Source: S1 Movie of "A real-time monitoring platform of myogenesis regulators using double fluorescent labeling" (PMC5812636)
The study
The authors label the cytoplasm and nuclei of C2C12 cells, a mouse myoblast line, with two fluorescent proteins so that differentiation in culture can be followed live, without fixing and staining. They use this to test regulators of myogenesis and scaffold coatings.

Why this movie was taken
It tests overexpression of MYF5, a myogenic transcription factor. All cells carry a doxycycline-inducible (Tet-on) human MYF5 construct. Left panel (DOX–): no doxycycline. Right panel (DOX+): 2 µg/ml doxycycline, to switch on MYF5. Green is cytoplasmic GFP; red is nuclear mCherry (H2B-mCherry), which can look orange where it overlaps green. Neither colour reports MYF5 level. Images were recorded every 2 h; the caption says for 7 days, while the printed clock runs from day 0, 0:00 to day 6, 3:00. Whether day 0 is plating or the change to differentiation medium is not stated. Each field is 1.70 x 1.27 mm; scale bar 300 µm.

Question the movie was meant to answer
How do the shape, arrangement and nuclei of the cells change over time, and does inducing MYF5 make any difference?

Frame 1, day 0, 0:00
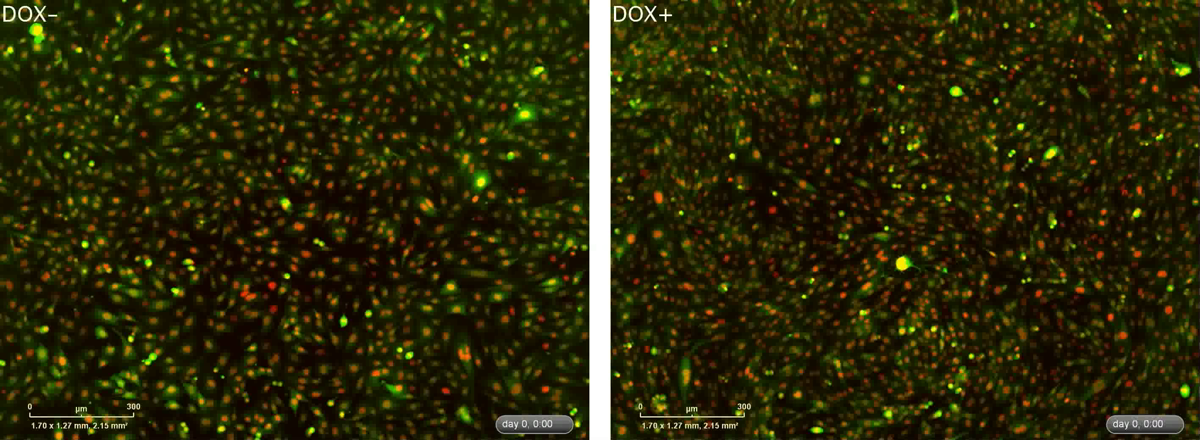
These C2C12 cells are mouse myoblasts, committed muscle precursors that divide while growth factors are plentiful. When they crowd together and mitogens fall, they normally leave the cell cycle, switch on myogenin, elongate and align, then fuse through myomaker and myomerger into multinucleated myotubes. MYF5 acts early in this programme, helping to specify myoblasts. In one C2C12 time course it was present in proliferating cells and stayed expressed throughout differentiation, sharing muscle promoters with MyoD and myogenin, although others link it to a non-differentiating reserve population [PMC3156637]. Forcing its expression could therefore either speed fusion or hold cells in the myoblast state. Cytoplasmic GFP will reveal cell shape and shared cytoplasm, while H2B-mCherry will show whether nuclei gather within one cell.

Both cultures now look like crowded, almost entirely mononucleated myoblasts, with separate nuclei scattered through short or spindle-shaped cells and no clear myotubes. Neighbouring cells share an orientation only weakly and in patches. The small, bright, rounded cells are probably dividing, loosely attached or dying. A large DOX+ spindle cell has an elongated nuclear signal, but I cannot tell whether it holds more than one nucleus. The DOX+ field holds roughly 1.6 times as many nuclei, and they look smaller, a starting difference that could itself affect fusion, so later differences cannot automatically be credited to MYF5.

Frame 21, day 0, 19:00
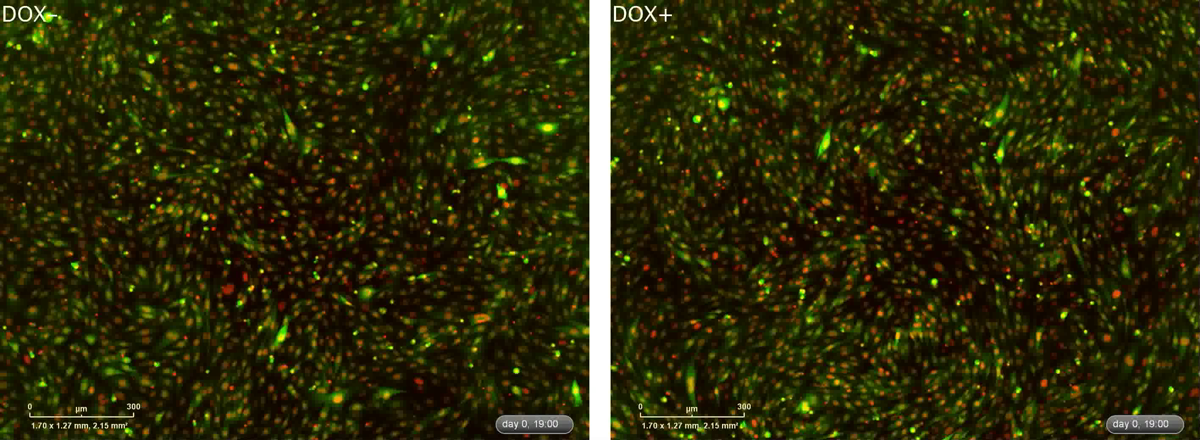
Both cultures are still crowding and organising as myoblasts rather than building muscle fibres. DOX– nuclei increase by about half and nearly reach the DOX+ number, while the already crowded DOX+ field gains almost none, so the sparser culture is probably proliferating until it catches up. Small bright cells often sit in pairs, as newly divided daughters would, although some rounded cells may be dying. As space runs out, spindle-shaped cells begin to turn parallel to their neighbours through contact and crawling. This ordering is still weak in both cultures: by 19:00 DOX+ shows short curved rows and is only slightly more aligned than DOX–.

Alignment places membranes side by side for later fusion but is not itself differentiation. A few long, GFP-rich cells stand out in both cultures and may be early differentiating cells. One DOX– cell carries a ring of nuclear lobes roughly 50 µm across from the start, so it more likely holds several clustered nuclei than one misshapen nucleus. No myotubes are evident. Doxycycline has probably had time to induce MYF5, but any effect on shape is small so far, and the slight DOX+ lead in alignment could equally reflect its denser start.

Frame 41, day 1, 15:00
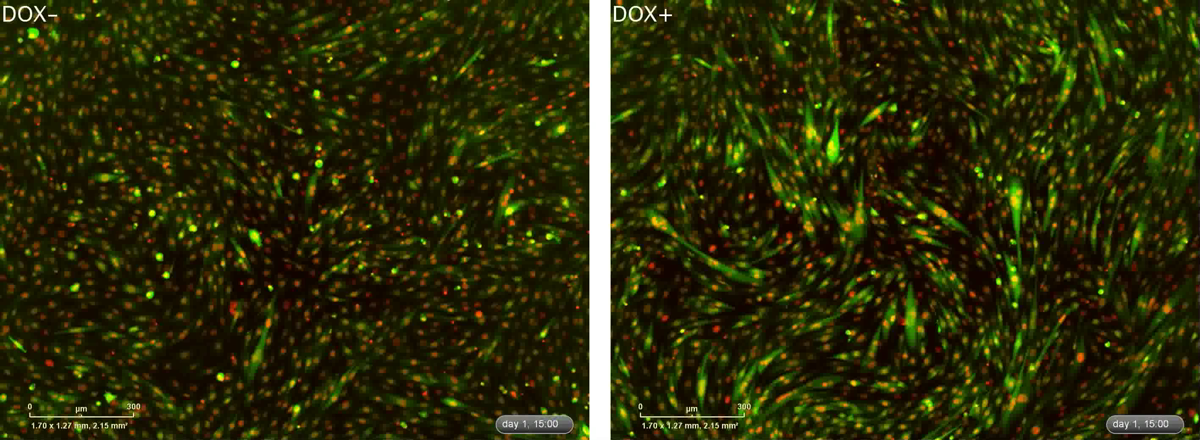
The DOX+ culture is now moving from alignment into differentiation, and its first myotubes are probably forming. From about day 1, 1:00, DOX+ neighbours line up into long curved streams, and from 5:00 many lengthen into GFP-rich spindles within them. By 15:00 some are thick, tapered cells well over 100 µm long, and several appear to hold two or more nuclei in one continuous cytoplasm. Fusion would explain this, because it pools cytoplasm and nuclei, but tightly overlapping cells could look similar at this resolution. Many dim, mononucleated cells remain between them, so the response is uneven.

DOX– cells become more aligned in places, yet nearly all stay short and mononucleated, with only occasional long cells. Rounded cells stay more common there, while in DOX+ they fall by about half, as earlier cell-cycle exit would produce if many are dividing. DOX– nuclei nevertheless drop by about a sixth from their earlier peak, so cell loss now outweighs any division.

The two fields now hold similar numbers of nuclei, so starting density alone explains the gap less well. Forced MYF5 is probably speeding cell-cycle exit and the switch to myogenin, rather than holding cells as myoblasts, though neither step is labelled here.

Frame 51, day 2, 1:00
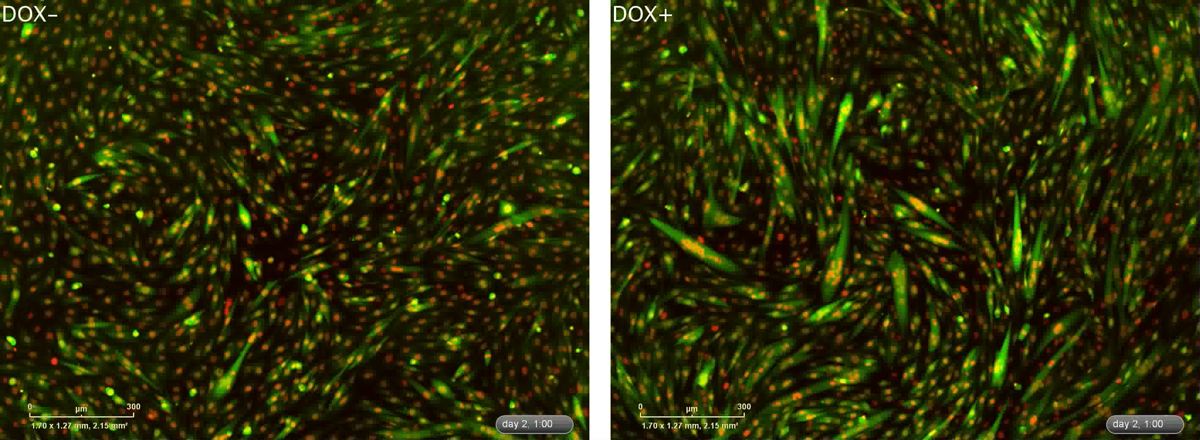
Early fusion in the DOX+ culture is now more convincing, with several cells becoming true multinucleated myotubes. Near the centre of the field, an irregular group of GFP-rich cells becomes, within about 2 h, one broad, fork-ended body with several nuclei. By 21:00 it has smoothed into a tapered spindle, its nuclei packed toward one end. This quick merger followed by slower reshaping fits membrane fusion and then cytoskeletal remodelling. Another long, curved cell shortens and thickens to nearly 300 µm, with its nuclei gathered mid-cell. In other studies, microtubules and dynein draw newly fused nuclei together, probably the same process here. Many mononucleated cells remain between the myotubes as possible fusion partners.

DOX– cells now align more and gain a few GFP-rich spindles. Their rounded cells stay about as common as before, while the number of nuclei slips slightly, so the culture is no longer growing overall even if some cells still divide. They seem to be starting the same programme later, which suggests that MYF5 advances its timing, though without replicates or a doxycycline-only control this remains provisional.

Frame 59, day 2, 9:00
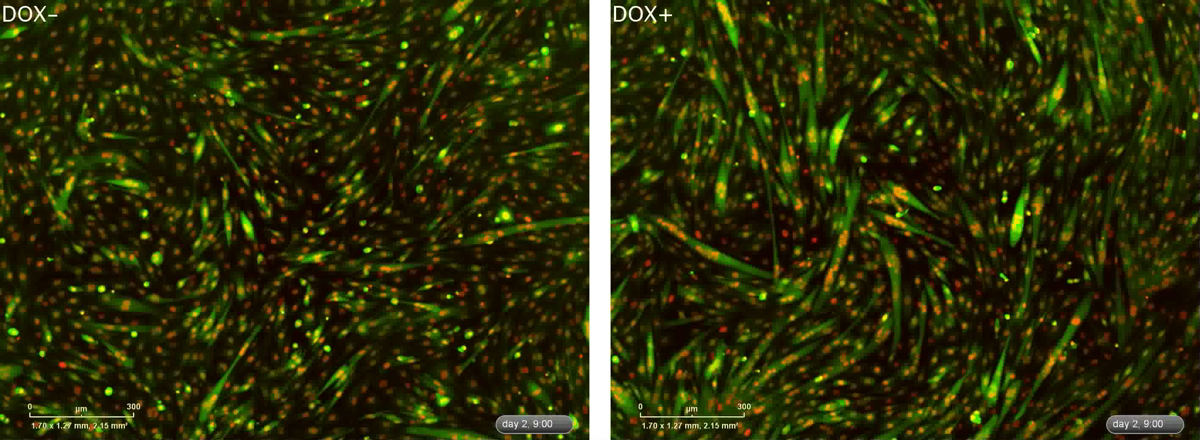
The larger DOX+ myotubes are now mainly lengthening and redistributing their nuclei. The long tube whose nuclei had gathered mid-cell slims and stretches from just under 300 µm to nearly 400 µm, and its nuclei become a looser row. Nuclei packed at one end of the central myotube also string out along it. In other studies, kinesin-1 and MAP7 spread nuclei along microtubules after the initial gathering; that may be happening here, although stretching alone could draw a cluster into a file. Added myoblasts may contribute to growth, but I cannot follow individual fusions.

One slender, GFP-rich DOX+ cell lengthens slightly, then collapses within 2 h to about half its length, becoming ragged and broad, before smoothing and re-elongating. An end probably lost adhesion and recoiled under actomyosin tension; fusion with neighbours is possible.

DOX– cells form more long spindles, a few probably early myotubes with nuclei in rows, which supports a delayed rather than absent programme. Small rounded cells are still about twice as common there as in DOX+, so some DOX– cells may still be dividing, although dying cells would look similar.

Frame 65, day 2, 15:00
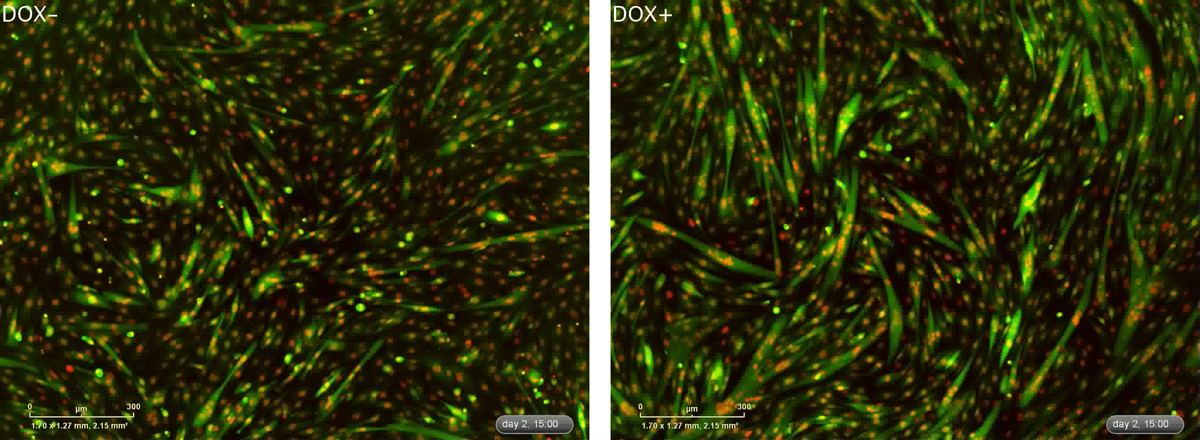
The DOX+ myotubes are remodelling internally as well as growing, with nuclei and cytoplasm shifting along them. In one central spindle of fairly constant length, clustered nuclei move from one end toward the other over 6 h; in a neighbouring long tube, two nuclear groups draw together into one row. Stretching alone cannot easily explain these shifts, so microtubule motors are probably involved, although whole-cell sliding may contribute. The curved tube's thickest region also moves toward its opposite end.

Fusion probably continues. A slender cell beside the spindle has one nuclear cluster at 9:00 and two by 11:00, then broadens into a fork-ended tube. A joining neighbour would explain this, but cluster splitting or overlap could too. A GFP-rich cell lengthens, rounds into a broad multinucleated body by 13:00, then re-extends branched, suggesting unstable adhesion.

DOX– cells form more long or branched GFP-rich bodies, some with clustered nuclei, but most remain mononucleated. Their programme is advancing, still behind DOX+.

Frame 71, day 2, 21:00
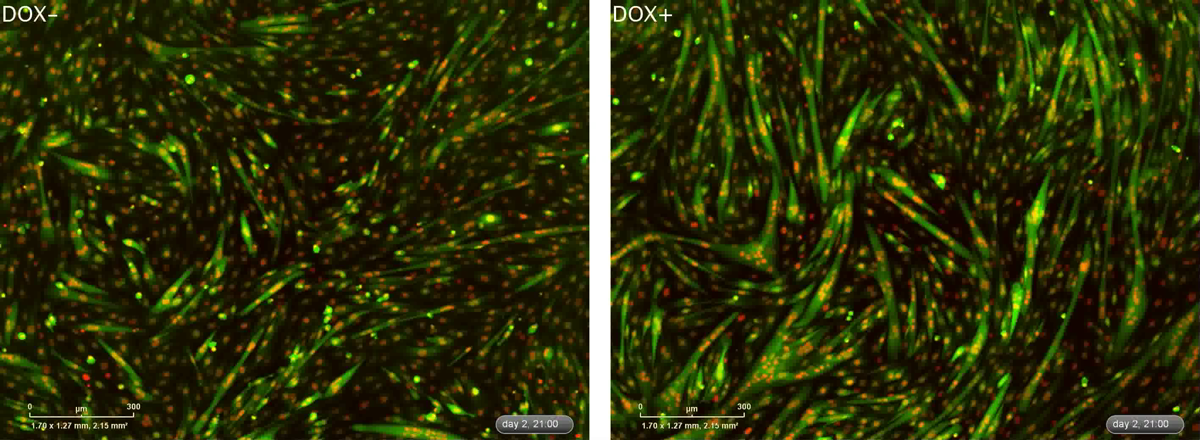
Fusion in DOX+ is now probably joining myotubes to each other, not just adding single myoblasts. The long curved tube meets the tip of a thin neighbouring tube; by 19:00 nuclei gather at the contact, and by 21:00 it is a three-armed body. On the opposite side of the field, a branched GFP-rich cell touches a dimmer tube end to end. Their sharp brightness step at 19:00 softens by 21:00, as mixing cytoplasm would produce, although overlap remains possible. Near the lower edge, GFP-rich spindles and a compact nuclear cluster give way to a broad, sheet-like body with many dispersed nuclei, suggesting several cells merging faster than they can reshape into a tube.

Existing tubes keep remodelling. In the fork-ended tube two separate nuclear groups become one row, mostly between 19:00 and 21:00, while its neighbour's end cluster spreads and splits.

DOX– gains more long spindles, some with nuclear rows, but no comparable large syncytium. MYF5 induction therefore remains associated with more advanced fusion, not merely longer cells.

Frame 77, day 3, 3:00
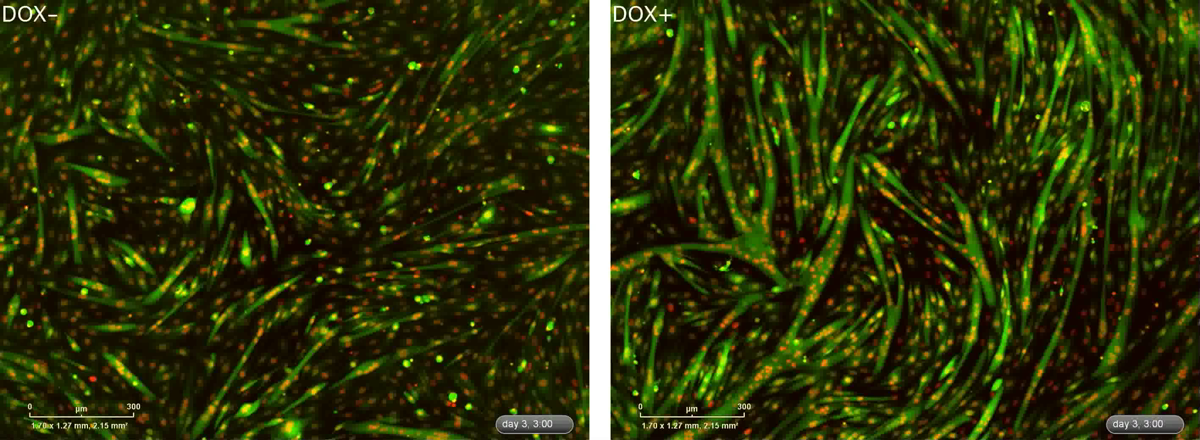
Tube-to-tube fusion is probably now building a branched network in DOX+. One slender myotube presses its tip against the side of a neighbour by 23:00. The neighbour thickens at the contact, and by 3:00 the two form a Y with smooth cytoplasm and nuclei at the junction, although close overlap could still mimic this.

The three-armed hub seems to gain a fourth arm. A branch of a forked tube above reaches it by 23:00, bunches its nuclei at its tip at 1:00, and by 3:00 runs into a widened hub without a visible edge, as a tip-to-hub fusion would, though lying over it would look alike.

The GFP-rich cell that met a dimmer tube loses its bright swelling and becomes one long, more evenly fluorescent tube. This strengthens the case for cytoplasmic mixing, though thinning also dims a cell. Its nuclei cluster near one end by 1:00, then loosen.

The broad sheet near the lower edge narrows while the tube above it fills with a long file of nuclei. The sheet is probably being drawn into that tube as actomyosin and microtubules reshape it.

Many mononucleated DOX+ cells remain, perhaps as unfused reserve cells. DOX– adds modestly longer spindles and early myotubes, but no comparable network.

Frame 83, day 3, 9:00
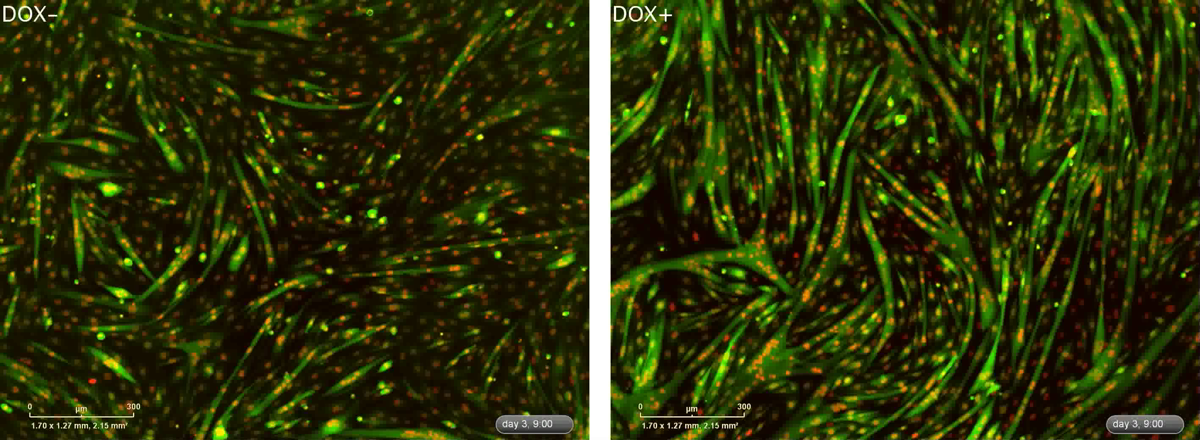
The DOX+ network is still being rebuilt, and its myotubes now narrow and pull back as well as join. The long diagonal tube thins along its middle, while its lower end gathers into a broad body by 9:00, with a crescent of nuclei around nucleus-poor cytoplasm. My earlier reading that this sheet was being drawn up into the tube now looks wrong, or at least reversible. Actomyosin tension on a weakly anchored end could pull contents back toward one end; separation of two overlapping tubes is also possible.

The hub becomes slimmer and loses its newest arm: the branch of the forked tube above narrows at 5:00 and tapers off beside the hub by 7:00, so that contact may never have been a fusion. As it withdraws, the forked tube's limbs thicken into a broad, multinucleated body above the hub, so pooling of its own contents explains that body at least as well as new fusion. The hub's other arms stay smoothly continuous, which supports real fusion there.

DOX– cells lengthen into more narrow tubes with nuclear rows, but still build no comparable network.

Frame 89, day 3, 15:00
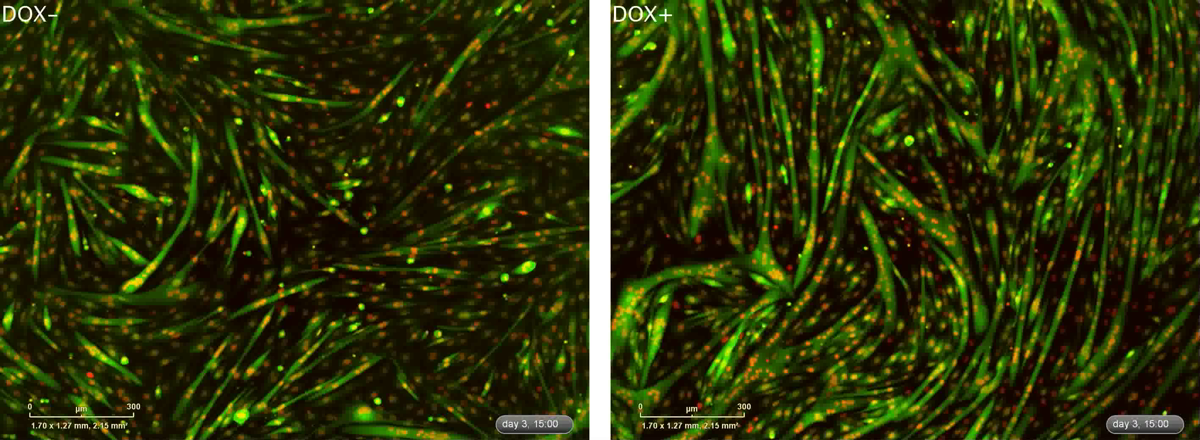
The DOX– culture is now building substantial myotubes of its own, which supports MYF5 advancing the timing rather than being required. At 9:00 a thin curved cell lies above a shorter GFP-rich one; by 13:00 a single bright, smoothly curved tube, roughly 500 µm long, spans their positions, and it persists at 15:00. End-to-end fusion would explain this, although one cell extending over another could too. Neighbouring spindles also lengthen, but DOX– remains less densely fused.

In DOX+, the three-armed hub keeps reorganising. Its upper arm thins near the junction at 11:00, then thickens into smooth continuity by 13:00, as cytoplasm flowing or being pulled through a persistent bridge might do. Nuclei scattered through the hub gather into a tight cluster in its lower arm, probably through microtubule motors. The opposite end of its long arm swells into a broad, nucleus-rich body, suggesting fusion with adjacent cells or pooling of its own contents. The lower sheet shifts farther from the hub and its nuclear crescent loosens, so it still has not settled into a tube.

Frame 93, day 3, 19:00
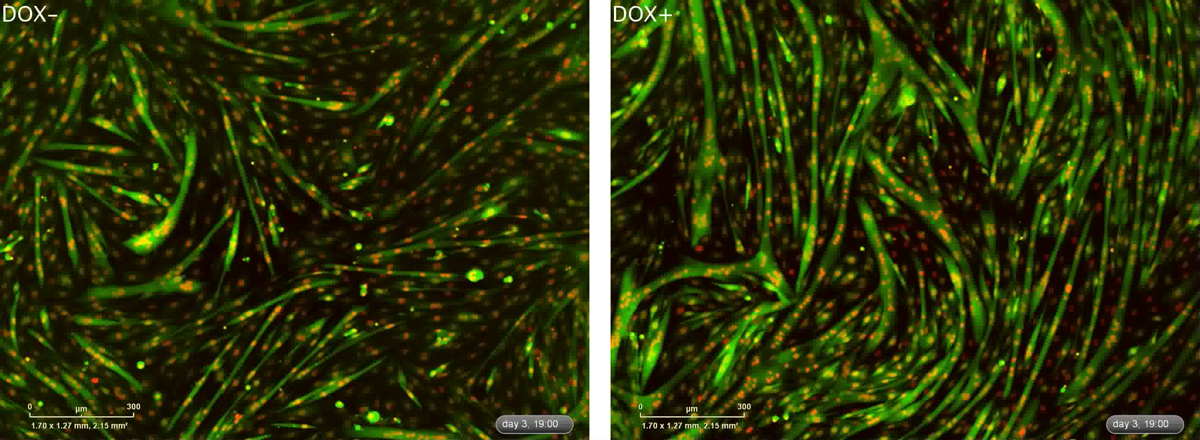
The DOX– culture's new myotubes are now fusing further and contracting their ends, much as DOX+ tubes did about a day earlier. At 15:00 a short GFP-rich spindle touches the side of the long curved tube; by 17:00 they form a Y with ragged edges. By 19:00 the tube has shortened to roughly 400 µm, its lower end a broad club packed with nuclei. Fusion followed by loss of tip adhesion and actomyosin recoil would explain this, although a dim spindle left alongside may mean the contact partly separated. The tube shortens and thickens as one body, which supports the earlier end-to-end fusion.

Below it, a dimmer tube draws in its far end by roughly 100 µm while a slender neighbour becomes continuous with its nucleus-rich end, probably another fusion.

In DOX+, the broad upper nucleus-rich body resolves into narrower tubes, suggesting cytoskeletal reshaping, or separation of overlapping cells. The three-armed hub persists as its long arm slims, while the lower sheet remains unresolved. DOX+ still holds far more fused muscle.

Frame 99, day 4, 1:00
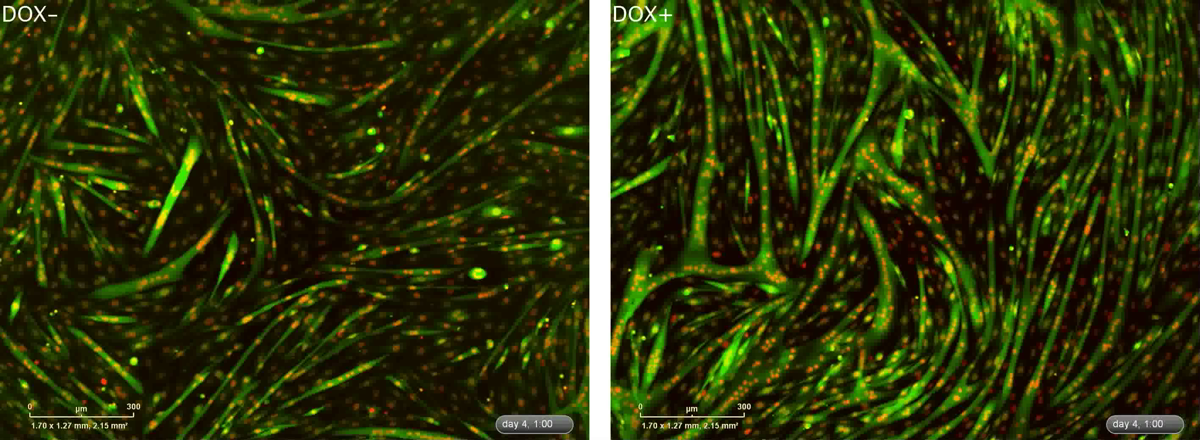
The new DOX– myotubes are now resolving into cleaner shapes, which supports the lower junction being a real fusion. At 19:00 that tube ends in a fork, with a nucleus-rich stub beside a slender arm. The stub broadens into the base of the arm by 23:00 and is absorbed by 1:00, leaving one smooth tube with nuclei in files through body and arm. Tension and cytoplasmic flow within a shared membrane would do this, whereas merely overlapping cells should keep separate ends. The curved tube above straightens, and its club-like end becomes a taper within about 4 h. Its crowded nuclei spread into separate groups without the tube lengthening, so microtubule motors or internal flow are more likely than stretching.

In DOX+, a long vertical myotube that ended just above the hub's long arm reaches it and, by 1:00, joins it through a flared, smoothly continuous base, probably a tip-to-side fusion. The network is still gaining connections, while many mononucleated cells remain in both cultures.

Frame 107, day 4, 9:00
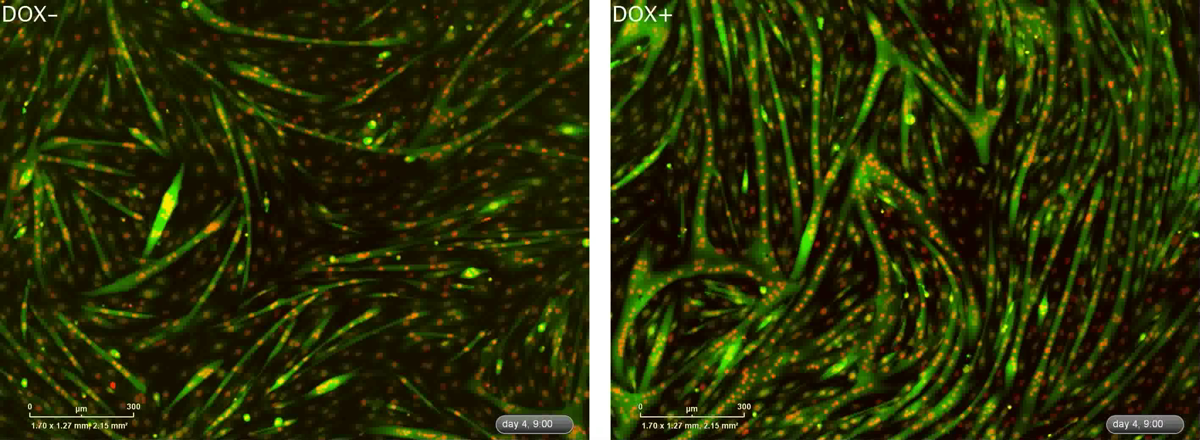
DOX– myotubes are still pulling in their ends and reshuffling their contents rather than simply growing. The straightened GFP-rich tube shortens from about 350 to 250 µm, mostly between 3:00 and 7:00, as its separate nuclear groups crowd together. By 9:00 it is a slightly longer, clean spindle with its nuclei partly separated again. Poor anchorage and actomyosin tension probably drive the recoil, followed by renewed spreading. The tube below stays smooth and loses its central bulge as midlength nuclei spread into a file, yet its end cluster persists, so nuclear spreading is local rather than uniform. Nearby, a short GFP-rich cell appears to round up, shift toward converging tubes and re-elongate, without clear fusion.

In DOX+, an upper diagonal tube and the vertical neighbour already touching it at 1:00 settle into one Y: the shared base flares at 3:00, fills with nuclei by 5:00, and its free tail slims by 9:00. A second slim tube curves into the same junction by 9:00, with nuclei beside it, probably another fusion. The vertical tube's flared junction with the hub's long arm has persisted for 8 h, favouring true fusion there. DOX– remains less fused.

